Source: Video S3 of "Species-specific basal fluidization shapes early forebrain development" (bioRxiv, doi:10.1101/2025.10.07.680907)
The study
The authors grow cerebral organoids from human, gorilla, chimpanzee and mouse pluripotent stem cells and compare tissue dynamics and mechanics in their neuroepithelia, using injected oil microdroplets, live imaging, perturbations and simulations.

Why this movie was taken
To follow nuclei in the basal region of the neuroepithelium, where nuclei are known to migrate along the apical-basal (radial) axis during the cell cycle. Live confocal imaging of untreated organoids. Five panels: top row, human day 10, day 15 and day 20 (hum d10, d15, d20); bottom row, gorilla day 10 and day 15 (gor d10, d15); bottom right is empty. Magenta: nuclei (mCherry-NLS). Green: sparsely labelled cell membranes (EGFP-CAAX; the caption calls them white). The caption also mentions mouse organoids and colour-coded tracks, but neither is seen in the frames checked. Printed clock 0 to 140 min, 15 frames, 10 min apart. Scale bar 20 µm according to the caption.

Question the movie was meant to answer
How do nuclei in the basal region move over time, and does this differ between species or organoid ages?

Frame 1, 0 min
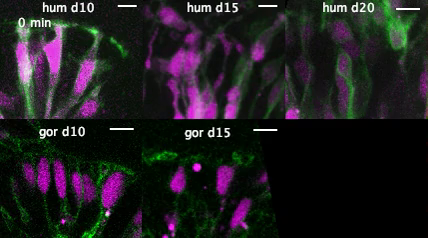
These are neural progenitors of the early forebrain neuroepithelium, a pseudostratified tissue in which each cell spans from the apical, lumen-facing surface to the basal surface while its nucleus sits at some depth between. In such epithelia, nuclei typically move basally in G1, spend S phase away from the lumen and return apically in G2 to divide, driven by actomyosin, microtubule motors and crowding by neighbours. The movie asks how nuclei behave at the basal end of this cycle, and whether species or age changes that.

At the start, many nuclei already lie close to the basal side. In human and gorilla day 10, EGFP-CAAX outlines a continuous outer tissue boundary, probably the basal surface, with mCherry-NLS nuclei just beneath it. The gorilla nuclei stand side by side, elongated along the radial axis, which suggests lateral squeezing; one human nucleus is in a cell whose body broadens toward the surface. Human day 15 cells are crowded at several depths, with mCherry also filling thin processes, so that signal is not strictly nuclear there. Human day 20 cells have slender, winding membranes around nuclei. Gorilla day 15 has fewer labelled nuclei, plus small bright round bodies, possibly fragments of dying cells. No mitotic figure is evident, and direction of movement cannot yet be read.

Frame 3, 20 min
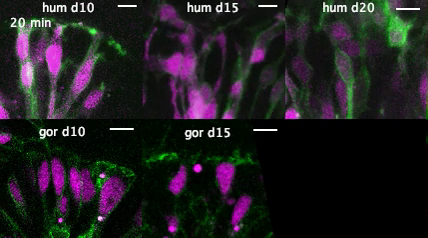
Nuclei are now moving in both directions near the basal surface, and neighbours on the same patch of tissue are not in step. The clearest mover is the human day 10 cell that was broad at the surface. Its mCherry-filled body withdraws apically by about a quarter of a nuclear length, nearly all after 10 min, and becomes a teardrop on a thin neck still attached basally, so the nucleus shifts while the cell stays anchored. Actomyosin contraction behind the nucleus or microtubule motors could drive this, but the movie cannot separate them. Beside it, one elongated mass resolves into two stacked nuclei, more likely two cells sliding apart than a division, as no mitotic figure appears. A deeper nucleus elongates and shifts basally.

In gorilla day 10, the large nucleus broadens and retreats slightly from the surface. The packed row keeps its depth but already exchanges members: a nucleus at its edge fades while a tapered one appears farther out and a small one appears beneath the row, probably by sideways movement through the focal plane. One gorilla day 15 nucleus becomes wedge-shaped, its wide end basal. One human day 15 nucleus slides apically along its strand toward the edge of view; the rest of days 15 and 20 changes modestly. This is too short for a species or age comparison.

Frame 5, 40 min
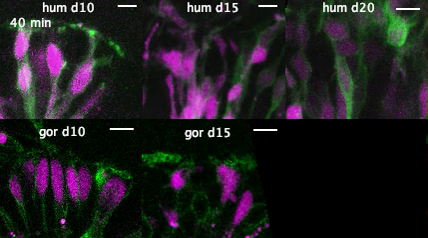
Near the basal surface most nuclei now change shape rather than travel, but one human day 20 nucleus has begun to move. Its membrane-labelled cell body slides apically by nearly half a nuclear length, mostly after 30 min, and the nucleus lying just beneath it shifts apically too. Nuclei closer to the surface hold their depth, so this is not drift of the whole tissue; one nucleus may be making room for, or pushing, the other.

In human day 10, the nucleus that withdrew apically has stalled and its basal neck has faded, so the earlier retreat was a short bout. A neighbour's thin basal process still ties its broader cell body to the surface. The deeper nucleus edges further basally until 30 min and then dims to a long streak, so it is probably leaving the optical section.

In gorilla day 10, one packed nucleus lengthens apically, mostly before 30 min, while its basal end stays put. The small nucleus beneath it disappears and another emerges at the edge of the row, so some turnover may be movement through the focal plane. The large nucleus rounds up. In gorilla day 15, one nucleus becomes compact and the wedge-shaped one draws out an irregular apical tail, perhaps squeezing between neighbours, though overlap with a small body below is possible. Human day 15 changes little.

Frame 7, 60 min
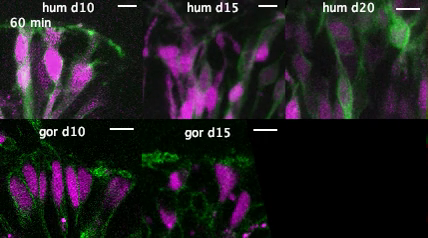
Progenitors in several panels show apical drift of the nucleus while the basal process stays behind as a thread. The clearest is in human day 20: the labelled cell body keeps sliding apically, by more than half a nuclear length in this interval and mostly before 50 min, leaving a long, thin process toward the basal side. The nucleus beneath it still moves apically ahead of it, while those nearer the surface stay, so two neighbours travel in file. The stalled human day 10 nucleus also resumes a slight apical shift, mostly after 50 min, as speckled mCherry appears basal to it, either another nucleus entering the section or filling of its own process. Its neighbour rounds up.

Human day 15 nuclei are moving the other way. The outermost nucleus of the crowded cluster shifts basally by roughly a third of a nuclear length and begins to separate from the one beneath it.

In gorilla day 10, adjacent nuclei trade space: the two at the row's edge broaden, one first lengthening apically, then the next nucleus abruptly narrows and loses its basal part after 50 min. Crowding could squeeze it deeper, but movement out of the optical section fits too. In gorilla day 15, the wedge nucleus's irregular tail resolves into a taper beside a small body, favouring overlap over a drawn-out tail.

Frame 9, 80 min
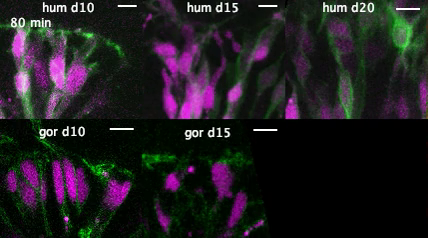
Human day 10 nuclei are again moving apically inside cells that stay attached at the basal surface. The nucleus that restarted earlier keeps going through both intervals, covering about a third of a nuclear length, and comes to lie against its neighbour, which also moves slightly deeper. The basal surface over these cells sinks by a smaller amount, so part of this shift belongs to the tissue. Behind the nucleus, the speckled mCherry gives way to a membrane-lined process reaching the surface, which favours reporter filling the cell's own process over a second nucleus, though one leaving the section remains possible. In the stacked pair, the deeper nucleus drifts apically while the basal one stays near the surface. Their growing separation cannot come from tissue sinking and fits two cells with independent movement.

In gorilla day 10, one packed nucleus slides a short way basally past its neighbours. The broad edge nucleus shifts inward as a small one appears beside it; entry into the optical section is likelier than division, since no mitotic figure is seen. The nucleus that narrowed earlier stays thin and lies a little deeper.

The outer human day 15 cluster nucleus moves slightly further basally and is now distinct from the one beneath, while a thin cell nearby swells as a nucleus moves in or enters focus. Human day 20's apical drift stops, so movement there is also intermittent. Gorilla day 15 nuclei mainly reshape.

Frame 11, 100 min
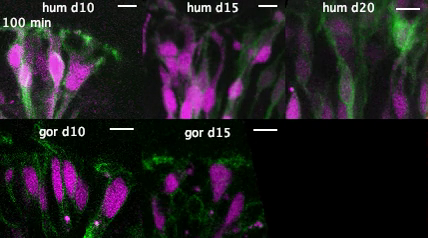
The two stacked human day 10 nuclei now move toward each other, so basal-region movement is reversible as well as intermittent. The nucleus near the surface slides apically by nearly half a nuclear length, slightly more before 90 min than after, while the deeper one reverses its earlier drift and shifts basally by about a quarter of a length, mostly after 90 min. Part of the tissue boundary on the far side of this field also sinks apically, but tissue movement cannot carry two adjacent nuclei in opposite directions. This supports two independently moving cells, although crowding may also push them. The neighbouring mCherry-filled body stops moving apically, narrows to a spindle and separates from the cell beside it, which becomes angular where its process runs to the surface.

In gorilla day 10, one packed nucleus slips apically past its neighbours and a deeper nucleus vanishes, probably out of section. The thin nucleus dims, then shows clearly at a deeper level, suggesting that it is sliding apically between its neighbours. The paired profile at the row's other edge becomes one long, smooth nucleus, so one probably left focus, or both were parts of one irregular nucleus.

In gorilla day 15, nuclei taper apically without clear travel. The human day 20 cell has stalled, although another nucleus brightens there as it enters the section. Human day 15 changes little.

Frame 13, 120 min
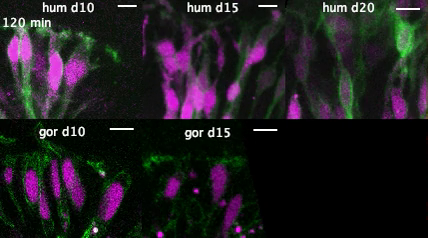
Human day 10 nuclei can move basally in fast bursts as well as apically. The deeper nucleus of the pair travels about one nuclear length toward the basal surface, roughly three quarters of it after 110 min, and ends level with its neighbour. That neighbour reverses its apical slide and shifts basally by only about a quarter of a length, so shared tissue movement cannot explain the whole burst. Separate processes now run below the two side-by-side nuclei, confirming two cells. In other neuroepithelia, basal drift is largely slow, random and partly passive (PMC7538155), and in zebrafish retina rapid basal runs are rare, brief and tend to start near the apical pole soon after division (PMC2791877). This burst happens close to the basal surface instead; it could reflect motor activity or sudden release from crowding. Nearby, the spindle-shaped nucleus lengthens while the angular one compacts beside it.

In gorilla day 10, the thin nucleus slides apically by roughly another quarter of a nuclear length and now lies deeper than the row, so gorilla nuclei are not fixed in depth. Its packed neighbours mostly reshape. In gorilla day 15, the wedge-shaped nucleus narrows and a deep one disappears, probably out of section, since no division is visible. Human day 15 changes modestly, and the human day 20 cell remains stalled.

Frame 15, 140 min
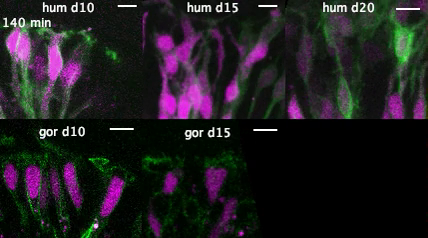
Human day 10 nuclei are still moving, and most now end closer to the basal surface. The paired nuclei continue basally by roughly a fifth of a nuclear length before 130 min; then one stays against the surface while the other slips back slightly. The spindle-shaped nucleus, after a long pause, moves basally by about a third of a length after 130 min as mCherry fills its surface-attached process. Its angular neighbour dips apically by 130 min, leaving a faint basal process, and then largely returns, so it has not simply been carried along with the others.

In human day 15, two basal nuclei in the crowded cluster move basally by about a third of a nuclear length as the one beneath stays, widening the gap between them. The human day 20 cell body also shifts apically again, mostly after 130 min, but a strongly labelled cell beside it shifts the same way, so some of this may be tissue movement.

In gorilla day 10, two packed nuclei fade as an edge nucleus enlarges, probably focal-plane exchange. One gorilla day 15 nucleus widens again at its basal end, probably reversible deformation or rotation, and a deep nucleus is visible again, which fits an earlier excursion out of section. Movement is intermittent and bidirectional, with no visible division, but so few nuclei cannot establish a species or age difference.

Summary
Neural progenitors remain stretched across the neuroepithelium while their nuclei shift along the radial axis. In the basal region this movement is intermittent, bidirectional and largely cell-specific. In human day 10, one nucleus moved apically in bouts (0–20 and 50–80 min), at first on a neck still attached basally, then moved back basally after 130 min. A neighbouring pair approached each other by 100 min; the deeper nucleus then moved basally by just over one nuclear length, most of it between 110 and 120 min, ending beside its partner. A human day 20 nucleus slid apically by about one nuclear length between 20 and 60 min, behind another moving the same way, then stalled. Human day 15 cluster nuclei moved basally at 40–80 min and again after 120 min. Most gorilla day 10 and day 15 nuclei kept their depth while lengthening, rounding or changing places in the row, but one thin day 10 nucleus probably slid apically between 80 and 120 min; several disappearances probably reflect focus. No division was visible. Actomyosin, microtubule motors and crowding are candidate drivers known from other epithelia, but the movie separates none of them. Nuclear length is the safer ruler: with a 20 µm bar, human day 10 nuclei would measure about 26 × 13 µm, twice their size in the study's other human movies, so the bar may really be 10 µm.

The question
The movie answers partly. It clearly shows that basal-region nuclei move both ways, pause and reverse, with neighbours out of step: human day 10 at 80, 100 and 120 min is the best evidence, and human day 20 between 20 and 60 min shows apical drift. Human nuclei also travelled farther. The most mobile covered about 1.4 nuclear lengths at day 10 and about one at days 15 and 20, whereas gorilla nuclei that stayed in focus kept within about 0.2–0.4. That is the direction the authors claim in their caption, which says pronounced radial fluctuations are exclusive to human. This movie alone does not prove it: each panel holds few nuclei from one field, the thin gorilla nucleus is an exception, and nuclei that leave focus cannot be followed. No consistent loss of movement with human age is visible, and no tracks or mouse organoids are shown.

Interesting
First, the human day 10 basal burst covered three quarters of a nuclear length in 10 min. In zebrafish retina, movement is mostly random, and the rare rapid basal runs tend to start near the apical pole soon after division (PMC2791877). This one ended at the basal surface, so motor activity or release from crowding are both open. In the study's hydroxyurea-aphidicolin movie, basal nuclei hardly change place over the same 140 min, which suggests that cell-cycle progress feeds the movement, although crowding looks higher there. I am confident in the burst, not its cause. Faster volumetric imaging with myosin or kinesin inhibition, and ablation of neighbours, could separate these.

Second, gorilla nuclei changed shape reversibly with little travel: the large day 10 nucleus broadened and became rod-like, and the day 15 wedge narrowed and widened again. Confinement may deform nuclei that cannot pass neighbours. Confidence is moderate because rotation or focus could contribute; three-dimensional segmentation and altered lamin levels would test it.

Third, mCherry-NLS filled processes in some human cells but looked mainly nuclear in gorilla. Overexpression or recent division is likely; nuclear-envelope leakage under squeezing is speculative. Matched expression levels and a cGAS or BAF rupture reporter would distinguish them.

